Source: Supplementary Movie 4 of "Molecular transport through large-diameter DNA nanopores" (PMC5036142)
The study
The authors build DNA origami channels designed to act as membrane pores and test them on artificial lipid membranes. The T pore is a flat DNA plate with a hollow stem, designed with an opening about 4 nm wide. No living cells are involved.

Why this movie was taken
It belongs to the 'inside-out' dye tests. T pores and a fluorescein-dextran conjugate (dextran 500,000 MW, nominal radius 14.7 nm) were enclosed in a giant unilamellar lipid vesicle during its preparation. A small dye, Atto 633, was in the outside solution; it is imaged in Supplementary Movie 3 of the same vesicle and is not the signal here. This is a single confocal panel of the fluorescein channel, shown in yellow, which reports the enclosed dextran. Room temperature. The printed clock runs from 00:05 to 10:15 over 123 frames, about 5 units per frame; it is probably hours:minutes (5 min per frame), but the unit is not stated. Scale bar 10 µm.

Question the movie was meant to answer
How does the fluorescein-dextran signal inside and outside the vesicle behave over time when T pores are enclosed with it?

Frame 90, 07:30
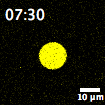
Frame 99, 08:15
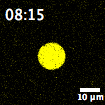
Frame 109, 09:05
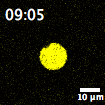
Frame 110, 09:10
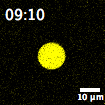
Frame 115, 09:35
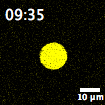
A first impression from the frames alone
Membrane-straddling body appears only after about two thirds of the movie, possibly built from membrane area freed by shrinkage. Seen: the reviewed frames up to 80 record no notch, then recurrent notches 1-2 µm deep and up to 3 µm wide start at 06:45 (frame 81; clear at frames 109, 116 and 122). Each is reversible and no dextran plume follows. From the notes: the companion Atto 633 movie shows a rimmed, lens-shaped body straddling the membrane at the clear notches, and the fitted membrane diameter falls about 3%. Inference: on a 14 µm sphere a 3% smaller diameter frees about 6% of roughly 620 µm², or nearly 40 µm² of bilayer. A closed 2-3 µm sphere needs about 13-28 µm². Slow osmotic water loss could therefore pay for an inward bud or daughter compartment filled with outside solution, which would exclude dextran. This would be membrane remodelling rather than leftover debris. Arrival of an outside vesicle, or a lens of oil or lipid, fits the notches equally well.

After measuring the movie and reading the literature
Late dents probably come from an attached body
Dents seen in one vesicle during the last third of the film mark a dark-cored, bright-capped body on its membrane, which is more likely stray material that attached than a bud built from the vesicle's own shrinking membrane, although the attachment itself was never seen.

A giant lipid vesicle holding T pores and a large dextran stays round for two thirds of the recording. Shallow bites then appear in its dextran-filled lumen, at changing places, and vanish again. They are real: the rim never deviates inward by more than 0.37 pixel in 80 early frames, but passes 0.8 pixel in 15 of the last 43, reaching about 1.1 µm. The dextran display is saturated, yet 15 of 16 late frames stay above the early maximum when brightened 1.4-fold and clipped again. Early absence is therefore not a display effect, though it is absence from one optical section of one vesicle.

The companion Atto 633 movie shows a lens straddling the membrane at each notch, with a bright outer cap, a fainter inner rim and a dark core, about 2 µm thick and mostly 2.5-4 µm wide.

The first reader proposed an inward pocket of outside solution, built from membrane freed by slow water loss. What would prove any origin is missing: the arrival or budding itself was not seen, and there is no membrane stain, oil stain or z-stack. What can be measured speaks mostly against the proposal. After allowing for blur from both rims, the core holds less Atto 633 than outside in 15 of 15 frames; without that correction the last two frames reach the outside level. The section radius falls by up to 3.8%, at the same pace before and after onset. Part of the dextran fall is lost brightness, and focus drift could supply the rest. Finally, loose bodies pass outside the vesicle at frames 12, 74 and 102. One of the three, at frame 12, has the same dark core, bright crescent and lack of dextran; the other two do not look alike.

I therefore favour stray material from the preparation, a sealed vesicle or a lipid-oil remnant, that attached and then roamed the surface. Its cap stands out from the rim in frames 81 and 83 but not 84, and widens later. Widening fits spreading, but would also fit growth or stronger staining. Oil versus water content is unresolved.

The paper makes vesicles by passing droplets through mineral oil, so remnants are plausible (inference). I found no mention of the body; the figure panels stop at 06:00, before onset. One of four no-pore control panels shows a rim indentation. Three other movies show none, with limited testable frames. Mobile oil droplets straddling giant-vesicle membranes and deflation-driven inward buds are both published. The observation stands; its remodelling interpretation is not supported, and it is not fully excluded.

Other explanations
1. Bud or daughter compartment made from freed membrane (about 12%). For: a 3-4% radius fall would free about 20-45 µm², enough area (inference); cap width grows with time; deflation is known to make about 2 µm inward buds (PMC10859933). Against: blur-corrected core below outside Atto in 15 of 15, no radius step at onset, outer cap amplitude 123-179 against about 25-45 for ordinary rim, free lookalike 1 of 3. A steady radius fall does not by itself exclude a bud, and a bud sealed early with low-Atto fluid is not excluded.
2. Body there from the start at a pole, later released (about 14%, may also be foreign). For: one section only. Against: 0 of 80 early frames, 15 of 43 late.
3. Saturation, noise or focus artefact for the notches (below 3%): both channels agree in 15 of 15 and 15 of 16 survive the 1.4x test. Focus drift stays a serious rival for the radius fall: about 1.8 µm from the equator would give 3.5% (geometry, inference).
4. T-pore-driven remodelling (below 5%): a no-pore control panel has an indentation (1 of 4 panels, low resolution, possibly a different kind of object); no notch in the other T-pore movies, which have limited testable frames.

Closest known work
Nearest: PMC11267425 (opened): triacylglycerol droplets sit between leaflets of giant vesicles; non-spherical ones protrude on both sides; droplets are mobile. Same: membrane-straddling lens shape, mobility. Different: oil added on purpose and stained; ours is unstained and unidentified, and appears late.
PMC10859933 (opened): osmotic deflation makes about 2 µm inward spherical buds holding outside fluid, paid for by mother membrane. Same: size, area budget. Different: many buds, imposed hypertonic stress, outside fluid inside.
PMC10144487 (opened): guide to emulsion-made vesicles; no match for residual oil or lens terms.
PMC5374201 (not opened, search listing): hemifusion between giant vesicles, relevant to a docked vesicle.
Left as new: only this single late-appearing example beside encapsulated T pores and dextran; no new principle.

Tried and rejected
Saturation hiding early notches: rejected (15 of 16 at 1.4x, 14 of 16 at 1.7x). Coupling of body size to vesicle area: cap width rises, but radius slope does not change at onset and depth has no trend, so coupling is not shown. Half-height radius in the Atto channel: discarded because the growing rim biases it; replaced by a step-plus-rim fit that is noisy in the first 20 frames. First search for loose bodies was contaminated by scale bar or clock and redone with them masked. Small bright rim spots in Atto at frames 73 and 75, just before onset, cannot be assigned to the body. Single-frame core fits are unstable (17 in frame 113). Correction to my first version: the 1.4x test count is 15 of 16, not 14 of 16.

